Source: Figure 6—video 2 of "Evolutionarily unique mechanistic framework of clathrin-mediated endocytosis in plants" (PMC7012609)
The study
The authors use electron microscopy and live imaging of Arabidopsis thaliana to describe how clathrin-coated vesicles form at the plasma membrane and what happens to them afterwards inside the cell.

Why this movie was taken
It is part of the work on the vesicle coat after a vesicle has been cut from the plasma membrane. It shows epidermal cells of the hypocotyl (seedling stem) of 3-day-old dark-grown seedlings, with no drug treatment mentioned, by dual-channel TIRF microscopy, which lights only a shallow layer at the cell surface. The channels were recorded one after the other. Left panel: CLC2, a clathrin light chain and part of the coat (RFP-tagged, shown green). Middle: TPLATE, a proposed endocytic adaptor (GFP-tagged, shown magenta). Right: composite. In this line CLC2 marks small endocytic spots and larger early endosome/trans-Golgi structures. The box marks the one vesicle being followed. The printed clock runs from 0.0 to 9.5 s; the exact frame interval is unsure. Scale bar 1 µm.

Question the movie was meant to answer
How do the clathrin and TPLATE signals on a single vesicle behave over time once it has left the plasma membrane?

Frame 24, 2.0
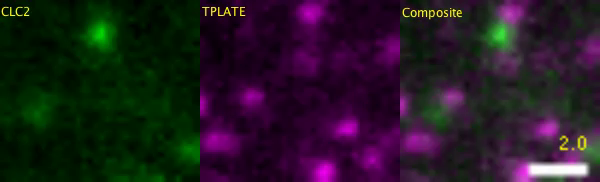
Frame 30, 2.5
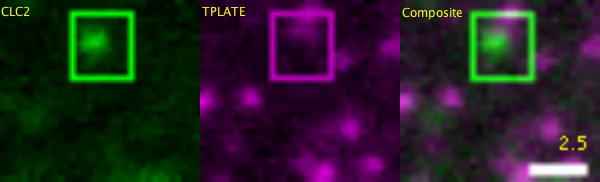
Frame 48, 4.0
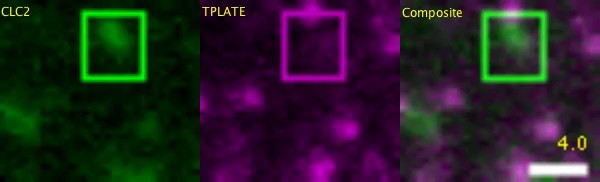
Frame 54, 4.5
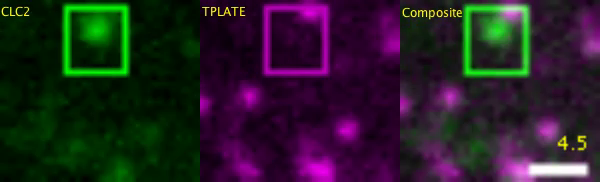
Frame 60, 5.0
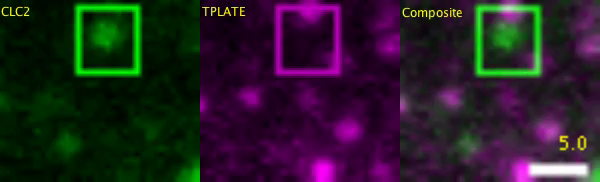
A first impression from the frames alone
Adaptor lost first: the tracked vesicle travels with clathrin but no detectable TPLATE for about 5.5 s. Seen: TPLATE coincides with CLC2 at 0.0-0.5 s. It is a separate spot at 1.0-1.5 s, a faint trailing trace at 2.0 s, and absent under a bright CLC2 spot at 3.0, 4.5, 6.0 and 7.5 s. CLC2 lasts to 8.5 s while neighbouring TPLATE sites stay visible. Established: in the animal and yeast picture, uncoating follows scission within seconds. Inference: adaptor and cage are removed in separate steps, and a freed plant vesicle can travel while still coated. A clathrin cage without its rim adaptor could act in tethering or delay fusion. This depends on one object having been followed throughout.

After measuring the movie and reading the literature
Clathrin spot travels on without its adaptor
In one filmed event in a plant cell, a clathrin-bright spot is visible for about 6.5 seconds with no detectable TPLATE, which is the paper's own published result, but the movie does not prove that this is the same vesicle that carried TPLATE at the start.

Not settled by this movie: whether the vesicle that carried TPLATE is the spot followed later. No membrane or cargo marker was used and sampling is every 0.5 s. My attempt to repeat the event in the only other movie with both markers gave 0 of 21 tracks, though almost all were stationary.

When a plant vesicle leaves the cell surface, does it lose clathrin and the TPLATE adaptor together or in turn? In this one event the first reader's observation is correct. At 0.0-0.5 s the boxed spot carries both. From 2.0 to 8.5 s TPLATE under the clathrin peak is within noise at 14 of 14 time points (-5 to 11 units, from 88-141 at the start), while clathrin stays at 54-118 and neighbouring TPLATE sites measure 44-97. Less than about 6% of the expected TPLATE remains on average. Bleaching and focus are not the cause.

Several measurements go against one continuous vesicle. The two centres are 0.3 um apart at 1.0 and 1.5 s while both are nearly still; one reference site shows up to 0.23 um, so this is only suggestive. Clathrin then jumps 1.16 um in the interval without a box, and it brightens where a departing vesicle should dim. Bright clathrin bodies also enter at the field edge. In the companion movie 30% of random points have a TPLATE-free clathrin body within that distance, no fewer than near vanished double-labelled spots in any useful sense (32%), and its one far-moving track never had TPLATE. In favour of continuity, the first spot vanishes as the second appears, with no comparable interior blob. I put continuity at about 50% and a different body at about 45%.

The biological claim rests on other data. The source paper states it with this movie as its example, in 18 of 20 vesicles, and prints the event in Figure 6A without the 2.0 s point; its legend says 19 events. Its averaged membrane curves do not show adaptor-first loss, but these do not follow released vesicles. Johnson et al. 2021 analysed 258 departure traces and found TPLATE leaving first in the significant majority, not enriched in purified vesicles and often at the rim. Early loss of a loosely held rim protein therefore explains the order without a separate active stripping step. Tethering and delayed fusion are untested here.

Verdict: a real measurement of a published claim. New are only the limit on residual TPLATE and the warning about identity. Simultaneous fast two-colour imaging with a cargo marker would decide.

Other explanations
1. Different body (about 45%): a mobile, TPLATE-free CLC2 body of the EE/TGN type passes a TPLATE site and is then followed. For: offset, jump and brightness rise; at 0.5 s the boxed spot has CLC2 105 against 4-22 at four other TPLATE sites; a faint CLC2 haze near the later position at 0.0-0.5 s (62 and 60, background about 30, sd 12). In Figure 6-video 1 a TPLATE-negative blob lies within 1.16 um in the next frame for 30% of random points and 32% of 91 vanishing dual spots, so a link over that distance carries little information; the only strict track displaced over 0.8 um there was TPLATE-free throughout with CLC2 86-130. Against: no bright CLC2 spot of its own at the later position before 2.0 s (26-56 smoothed), and the original disappears as it appears.
2. Cluster or merger of CCVs: overlaps both and is not separable here. A 2026 review describes mobile CCV clusters.
3. Channel lag: recording was sequential, but lag cannot give a steady offset between nearly still spots or 14 empty points. Rejected as the main cause.
4. TPLATE bleaching, defocus or detection limit (under 5%): neighbours stay visible.

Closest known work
PMC7012609 (opened, source, nearest): same event, same conclusion. All that is left as new is my numerical limit on TPLATE and the identity caveat.
PMC8691179 (opened, Johnson et al. 2021): TPLATE-GFP and CLC2-TagRFP in hypocotyl by spinning disk at RT or 12 C; 258 departure traces from 14 cells, TPLATE leaving first in the significant majority; TPLATE not enriched in purified CCVs and at the rim in about 17% of colocalised events by SIM. This favours a loosely attached rim protein over a coat layer stripped in a second step.
PMC13176895 (opened, 2026 review): delayed or partial uncoating and mobile CCV clusters.
PMC11361644, PMC7615741, PMC6334190: search results only, not opened.

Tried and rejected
Repeated frames collapsed to 20 points. Box pixels masked in fits and apertures; fixed-position profiles on the panels are contaminated by box lines. A TPLATE spot hidden under the box line was sought in the composite panel: none (51-78 at 0.0-0.5 s against 153 at 1.0 s). TPLATE fits in the box after 2.0 s lock onto stationary neighbours, so apertures were used. Registration checked at two resident sites: one within 0.10 um from 1.0 s, one up to 0.23 um; earlier fits at the first are affected by the box edge. My first statement that no other CLC2 blob is as bright was wrong for the field edge and is corrected. Proximity test in Figure 6-video 1: 32% against 30%, no excess; includes threshold flicker. Strict tracking there: 0 of 21 sequential losses, weak because nearly all tracks are stationary. Other movies lack the TPLATE channel according to their legends and were not opened.

